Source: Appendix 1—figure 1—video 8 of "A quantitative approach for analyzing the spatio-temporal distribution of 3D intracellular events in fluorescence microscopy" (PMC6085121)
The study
The authors present QuantEv, software that measures where labelled membranes lie and move in cells of different shape, and apply it to Rab6 and Rab11 trafficking.

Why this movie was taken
It is an example from the Rab11 dataset. A human RPE1 cell, spread on a disk-shaped fibronectin micropattern (pattern area for the study's disks 1100 µm²), expresses fluorescent Rab11, a marker of recycling membranes (the text says mCherry-Rab11, the methods Rab11a-GFP). Live TIRF imaging, 100x objective, at 37 °C, shows fluorescence near the plasma membrane in one greyscale panel. If it is video 8, the cell was treated with Latrunculin A (3 µM), which inhibits actin polymerization. Frame interval, time relative to drug addition and scale are not given for this file; there is no printed clock or scale bar.

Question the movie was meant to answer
How are Rab11-positive membranes distributed, and how do they behave over time, in a disk-shaped cell when actin is disrupted?

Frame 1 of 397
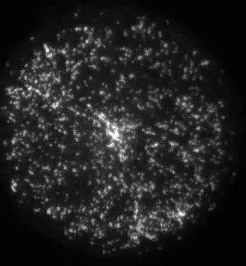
This RPE1 cell, spread into a disk on fibronectin, is sorting and recycling membrane. Rab11, in its GTP-bound form, marks the recycling endosomes that carry internalised receptors and other cargo back to the surface. In other work, these carriers gather around the centrosome and travel along microtubules with kinesins and dynein, while myosin Vb, bound through Rab11a and FIP2 (PMC6328864), acts near the cortex as a dynamic tether that keeps peripheral recycling membrane on actin and opposes its return to the centre (PMC2533098). If this is the Latrunculin A cell, the drug sequesters actin monomers, so filaments are lost as they turn over, and the experiment asks which parts of Rab11 organisation survive on microtubules alone.

At this moment the cell holds Rab11 in two pools. A dense, elongated cluster lies near the cell centre with short arms reaching outward, probably the pericentrosomal recycling compartment or tubules from it that come close enough to the base to be excited by TIRF. Hundreds of separate puncta, probably vesicles or short tubules, populate the rest of the basal cortex, crowding unevenly toward the periphery and stopping short of a dim outermost rim. A few line up in files, as if along microtubules, but one frame cannot show transport. Nor can it show an actin defect, since actin is unlabelled and there is no untreated cell to compare.

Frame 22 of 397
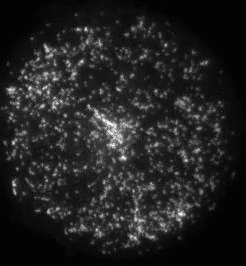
The cell is remodelling its central recycling compartment while its peripheral Rab11 membranes largely keep their places. The compact Rab11 focus gradually loses intensity, and the arm leading from it becomes straighter and more continuous, with thin parallel strands by the end. The arm's outer end hardly advances, so this looks more like membrane redistributing along an existing axis than a tubule growing outward. Microtubules near the centrosome probably provide that axis, with motors drawing the membrane into tubules or rows of vesicles; membrane moving in depth through the TIRF field could also change the brightness.

Toward the periphery, individual puncta rearrange, but several bright clusters and the long radial file persist. The file's persistence fits a stable microtubule track, although no carrier can be followed along it here. The clusters may be tethered or docked near the cortex. If actin is disrupted, some local retention would then survive without intact filaments, but this interval cannot test that.

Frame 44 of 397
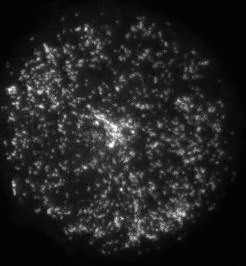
The central recycling compartment keeps redistributing its membrane, now drawing into a more compact form. The straight, stranded arm loses its clean outline and its outer stretch thins, although the tip stays in nearly the same place. Meanwhile a bright Rab11 spot builds up at the arm's inner end, and a separate spot farther out fades. Dynein-driven return toward the centrosome could produce this, but so could tubule breakup or membrane shifting in depth; no carrier can be traced inward.

Near the periphery, a short Rab11 streak extends inward into a thin line, and by the end a fine, curved thread lies between the centre and the cell edge. Both are probably recycling tubules, or closely spaced vesicles, drawn along microtubules. The bright edge clusters stay in place while many small puncta between them rearrange, which fits longer-lived docking sites among mobile carriers. If this is the drug-treated cell, Rab11 membranes can still form elongated structures with actin assembly inhibited.

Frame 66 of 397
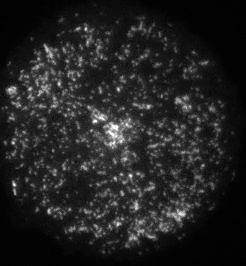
The central recycling compartment is separating into two Rab11 domains. The bridge between the arm and the core thins until a dark gap divides them, while the core gathers into a broader, irregular mass and the arm's remnant stays in place with a bright spot beside it. If the arm had simply been pulled inward, its outer part should have moved toward the core, so tubule fission or loss of the vesicles linking the two now seems more likely. The bridge could also have lifted out of the TIRF field.

Elongated Rab11 structures elsewhere come and go. The curved thread fades almost completely by about frame 56, then reappears around frame 62 along nearly the same curve, briefly continued by a second thread farther out, and is dimming again at the end. A tubule or train of carriers reloading one persistent microtubule would do this, as would a tubule dipping in and out of the TIRF field. The long radial file breaks up, leaving a short inner segment and the cluster near the edge. Its carriers probably dispersed, although the microtubule itself may remain. The brightest edge clusters still hold their positions, so peripheral retention outlasts these linear arrangements, whether or not actin is disrupted here.

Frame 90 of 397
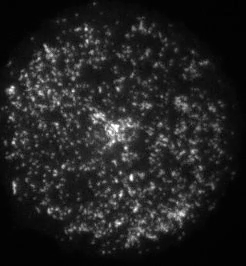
The central recycling compartment is rejoining its detached arm and sending out new ones, so the split in my last note was reversible. The dark gap holds at first, then a thin Rab11 bridge spans it and persists, dimmer, to the end. Meanwhile the core changes from a blocky mass into a star, with one arm reaching sideways and another, newly drawn, pointing away from the old one. A further strand briefly reaches a small satellite patch, then breaks, leaving a spot between them.

Arms meeting at one focus fit membrane spread along microtubules radiating from the centrosome, with motors pulling tubules out while fission or retraction removes them. Re-fusion, vesicles refilling the gap, or a bridge dropping back into the TIRF field could each explain the reconnection.

The peripheral clusters still hold their places while puncta among them reshuffle. If actin is disrupted here, central remodelling and peripheral retention both continue.

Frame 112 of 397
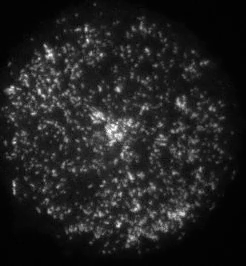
The central recycling compartment is dismantling its newest arm and becoming a compact, granular mass. The arm pointing away from the older one first stretches a little farther and thins. Its outer part then breaks, around frames 100–106, into two or three dim Rab11 puncta that stay almost where the arm lay, while the part joined to the core shortens to a stub and the core beside it fills out into several bright spots. Because puncta are left along the former path, tubule breakup, or the spreading out of a row of vesicles, fits better than the whole arm being hauled back by dynein; the stub itself may still have retracted. Partial lifting out of the TIRF field could add to the loss. The old arm keeps its position, only faintly bridged to the core, so neighbouring arms appear to be remodelled independently.

Between the core and one edge, Rab11 puncta come to lie along a curved line late in the interval, probably carriers sharing a microtubule, although chance alignment is possible. Farther out, one patch tightens and brightens, perhaps as vesicles gather, while the main edge clusters stay put. Peripheral retention therefore continues alongside central turnover, whatever the actin state.

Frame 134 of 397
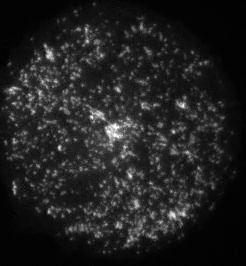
The central recycling compartment is condensing further while its arms are remodelled. The core's separate bright spots draw into a denser mass, and the sideways arm beside it becomes more diffuse. Vesicles may be clustering or fusing near the centrosome, although movement deeper into or out of the TIRF field could also change these intensities. The old arm stays in place but loses its parallel strands, turns granular, then tapers by the end into a thin outward thread. That suggests membrane is again being drawn along the same axis, probably by kinesin on a persistent microtubule.

Elsewhere, the curved line of Rab11 puncta seen last time breaks up, leaving a short streak, so any shared track was occupied only briefly. One punctum between the core and the edge brightens early and then stays put, as a tethered or stalled carrier might; no fusion burst is evident. The main edge clusters persist again, though their internal spots rearrange, so retention acts on sites whose membrane content still changes.

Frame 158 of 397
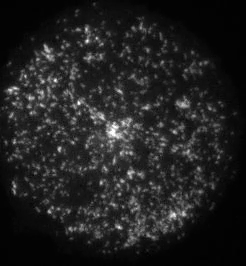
The central recycling compartment is again sending membrane along its old arm's axis, now farther than the arm's bright body reached last time. The earlier outward thread first fades, leaving the arm short and compact. A Rab11 spot then brightens beyond its tip, and a thin line comes to join the two, while the arm's body becomes dimmer and more granular. The spot builds up almost in place, so I cannot say that it was carried out from the core. Vesicles may have gathered at a stop on a microtubule, or a tubule end may have moved down into the TIRF field. Reuse of this axis supports a persistent track whose membrane load comes and goes.

The core narrows somewhat, and a loose row of puncta appears beyond the new spot, perhaps continuing the route toward the periphery. Most edge clusters persist, but the elongated one nearest that region loosens into separate spots, so even long-retained sites can partly disperse.

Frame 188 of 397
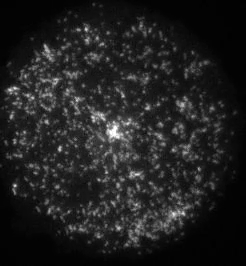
The central recycling compartment is loosening its link along the old arm's axis and spreading a fine network on its other side. The outer spot on the old arm dims and smears into a short streak while shifting slightly outward, by well under 1 µm; its thread to the arm goes with it, and the arm condenses into a rounded body set off from a brightening core. The spot's outward shift argues against its being drawn back to the core. The thread could have been severed, emptied or lifted from the TIRF field, and it did not become a sustained route to the edge.

On the core's other side, an arc of Rab11 puncta becomes more continuous and is briefly linked to the core by a thin strand. Faint loops and straight strands then fill that area, probably thin tubules on several microtubules, or deeper membrane coming nearer the base.

The stalled, punctum-like carrier beside the core stays put, and most edge clusters persist, but one compact peripheral patch loosens into separate spots. Retention is therefore site-specific, and if actin is disrupted, thin tubules still form.

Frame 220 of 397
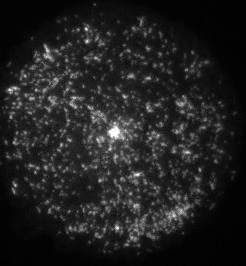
The central recycling compartment is condensing into a compact, rounded Rab11 body while the membrane around it disperses. The core loses its uneven projections and fills into one bright mass, as the old arm spreads into a dimmer, granular patch that stays in place. The fine strands on the core's other side break up into puncta, so that network was transient too. Dynein-driven gathering near the centrosome probably concentrates the core, but no membrane can be followed from arm to core, and some may simply have shifted in depth. A short spike of Rab11 stands out from the core around frame 216 and is gone by 220, so even the compact state still puts out brief tubules.

Elsewhere, a short Rab11 streak shrinks into a bright spot, holds position, then dims, perhaps a tubule retracting or breaking into vesicles. The carrier I called stalled keeps its place for most of the interval, then divides: between about frames 208 and 216 it resolves into two puncta that draw nearly 1 µm apart. Either one endosome underwent fission, or two carriers held side by side separated. Its retention was long but reversible, and it ended without any visible fusion burst.

Most edge clusters persist, though the brightest loosens slightly, so peripheral retention still outlasts central tubules.

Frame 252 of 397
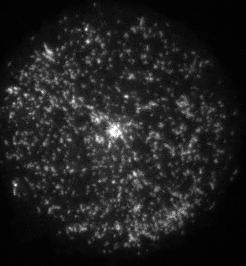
The central recycling compartment is opening out again from its compact state, first along the old arm's axis and then in new directions. A thin, straight Rab11 bridge rejoins the core to the arm, and membrane beyond the arm lines up into an arc reaching a patch farther out. The bridge later blurs as the core roughens into a star, and by the end a fine tubule-like strand points away from the old arm. Repeated use of one axis, alternating with brief arms elsewhere, fits a radial microtubule array on which kinesin and dynein keep redrawing the membrane. Because the strand appears late, I cannot tell outward growth from a tubule settling into the TIRF field.

Away from the core, scattered puncta give way to a bent Rab11 streak, and a nearby punctum brightens and then holds its place. The streak may be a tubule or aligned vesicles, since no carrier can be followed into it. Most edge clusters persist, though the dense one that had begun to loosen spreads further, so its retention is still weakening.

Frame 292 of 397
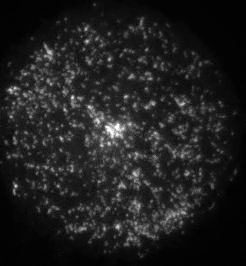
The central recycling compartment is spreading from a compact star into a broader, granular mass while its side branches are dismantled. The fine strand pointing away from the old arm fades early, so it was another short-lived tubule. The core then widens and resolves into several bright Rab11 spots. A small satellite patch beside it first holds its shape, then loosens into scattered puncta. Tubule fission and vesicle dispersal probably contribute, although depth shifts in the TIRF field could also separate the spots.

The old arm stays on its axis. The spot just beyond it barely moves, and by the end membrane fills the space between them, making the arm longer and narrower. Membrane redistributing along a persistent microtubule fits this better than tip growth.

Away from the core, the bent streak divides. Its inner end separates by about frame 258, condenses into a bright spot by 270 and then dims, while its outer part persists as a shorter streak. That is breakup, by fission of a tubule or parting of aligned vesicles, and not simple retraction. The neighbouring punctum dims in place. Most edge clusters persist; one inner patch tightens and brightens on one side, so retained sites can regain membrane as well as lose it.

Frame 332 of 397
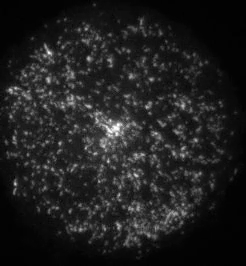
The central recycling compartment is merging with its old arm again, this time along a broad front rather than a single thin bridge. A dark gap first separates the two, and a Rab11 spot brightens at the arm's inner end. That spot then disperses as the core roughens, and fine strands fill the gap until arm and core form one wedge, brightest at the core. Several tubules on neighbouring microtubules, or vesicles packed between them, could make this connection; I cannot tell which way membrane moved, and some may have settled into the TIRF field. The spot beyond the arm stays put, so the arm has not advanced outward.

Beside the core, loose puncta gather into a rounded satellite patch that persists, probably a local vesicle cluster or a membrane domain nearing the base.

At the periphery, one retained cluster becomes continuous with a short inward streak, while a bright punctum near another edge gradually dims. Most other edge clusters persist, so if actin is disrupted, their retention still outlasts the central rearrangements.

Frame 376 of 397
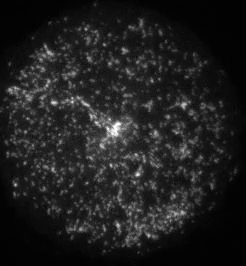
The central recycling compartment is sending membrane outward along the old arm's axis, nearly linking the cell centre with the zone of peripheral puncta. The broad wedge first resolves into parallel Rab11 strands. The long-stationary spot beyond it stretches into a streak, and between about frames 354 and 372 the arm's outer piece slides some 2 µm outward (taking the disk as 1100 µm²) until the two are continuous. This movement can be followed, and kinesin pulling a tubule or a packed group of vesicles along a microtubule is its likely cause; settling into the TIRF field alone would not shift it steadily along the axis. Beyond the streak, puncta already loosely lined up become a clearer bent row, and the spot at its far end brightens almost in place, perhaps as carriers collect there.

Nearly at right angles to this arm, the core draws out a short, straight strand that later blurs. The satellite patch loosens and then shrinks to a small bright remnant that stays beside the core.

Near the edge, a curved line of Rab11 now meets one retained cluster, and the brightest streak nearby dims. Most other clusters remain. If actin is disrupted here, outward movement and long-range alignment of recycling membrane evidently do not need intact filaments.

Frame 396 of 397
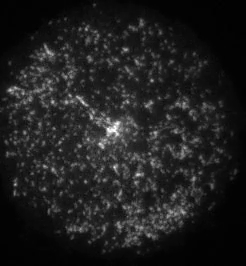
The central recycling compartment keeps its main arm while the extension that had nearly linked it to the periphery fades. The bright outer spot dims within the first few frames, and the bent row becomes dimmer and more granular, although puncta still lie along its path at the end. The arm's straight outer segment stays bright and edges outward by about half a micrometre, and narrow parallel strands still join it to the core. Carriers leaving the far part of the route, or membrane lifting from the TIRF field, fit this better than retraction of one continuous tubule, which should have shortened the arm too. The link was therefore fullest only briefly, but the route itself has not been cleared. The straight segment is probably a tubule, or tightly packed carriers, on a persistent microtubule.

The core becomes slightly more granular, and the small patch beside it persists. Near the edge, the curved line loosens, but the cluster it met and the other large clusters remain. If actin is disrupted, the movie ends with central tubulation and peripheral retention both intact; without an untreated cell, it cannot show how far either has changed.

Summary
The RPE1 cell keeps Rab11 recycling membrane in two pools: a central compartment, probably pericentrosomal, and about 600 puncta near the basal cortex. The central pool is remodelled continually while its position holds. It separates from its main arm by frame 66, is thinly rebridged by 90, and condenses through 112–134, when a newer side arm breaks into puncta. Fine strands form on its other side by 188 and break up by 220, when the core is compact and rounded. It reopens by 252, broadens by 292, and merges with the arm again by 332. Between about 354 and 372 a piece of the arm slides some 2 µm outward (taking the disk as 1100 µm²), so that by 376 it nearly joins the peripheral puncta; by 396 the far part of that link has dimmed but is still traceable.

Repeated use of one axis, and this outward slide along it, fit motors moving membrane along persistent microtubules, although microtubules are unlabelled and depth shifts in TIRF could contribute. At the periphery, most puncta jitter near one place: roughly half can be followed for 40 frames and a fifth for 200. One carrier held since about frame 120 splits into two near 208–216. Several larger clusters persist from frame 1 to 396, probably by tethering or repeated refilling. Some sites loosen (188, 252) and others gain membrane (292). The frame interval is unknown and each image is shown about twice, so no rates can be given.

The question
Partly. The movie clearly describes distribution: Rab11 is concentrated in a central compartment and in many unevenly crowded cortical puncta, with a dim outermost rim that carries few (frames 1, 158, 396). It also shows behaviour: reversible splitting, breakup and outward extension centrally (66, 90, 112, 188, 376), alongside long-lived peripheral clusters (1–396). Long straight runs of single puncta could not be established: those found by automatic tracking only modestly exceeded chance.

It does not show the effect of actin disruption. The treatment is uncertain, actin is unlabelled, and there is no before-drug comparison. Another round cell in the same series, uncaptioned, has a similar share of signal at its centre, but its conditions and interval are not given. If this is the Latrunculin A cell, both pools, linear membrane structures and outward movement persist under the drug, but their amount, speed or retention could still be altered. In earlier work the drug nearly doubled the share of fast-moving myosin-Vb vesicles (PMC2533098), which this movie cannot test. Fusion could not be identified.

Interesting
1. The main arm keeps returning to one axis, pointing toward a densely populated peripheral sector (frames 1, 90, 158, 292, 396), and membrane moves outward along it (354–372). The cell may have a preferred recycling route despite its symmetric pattern, perhaps along a stable microtubule bundle. Reuse is clear; the cause is a guess. Imaging Rab11 with labelled microtubules and centrosome, then using low-dose nocodazole, would test it.

2. Some edge clusters are elongated, and one keeps the same place and orientation at frames 1, 158, 292 and 396. Rab11 membrane may be held at adhesions, perhaps supporting integrin recycling; secretory RAB6 carriers are known to fuse beside focal adhesions (PMC6605799). Persistence is well supported, the adhesion link weakly. Co-imaging paxillin would test location; photobleaching a cluster would separate retained vesicles from exchanging ones.

3. The core alternates between compact (220) and branched (252, 396) states. This could reflect changing dynein–kinesin balance, or depth changes; I am moderately sure of the shape changes only. Volumetric imaging alongside TIRF, then acute motor inhibition, would distinguish these.

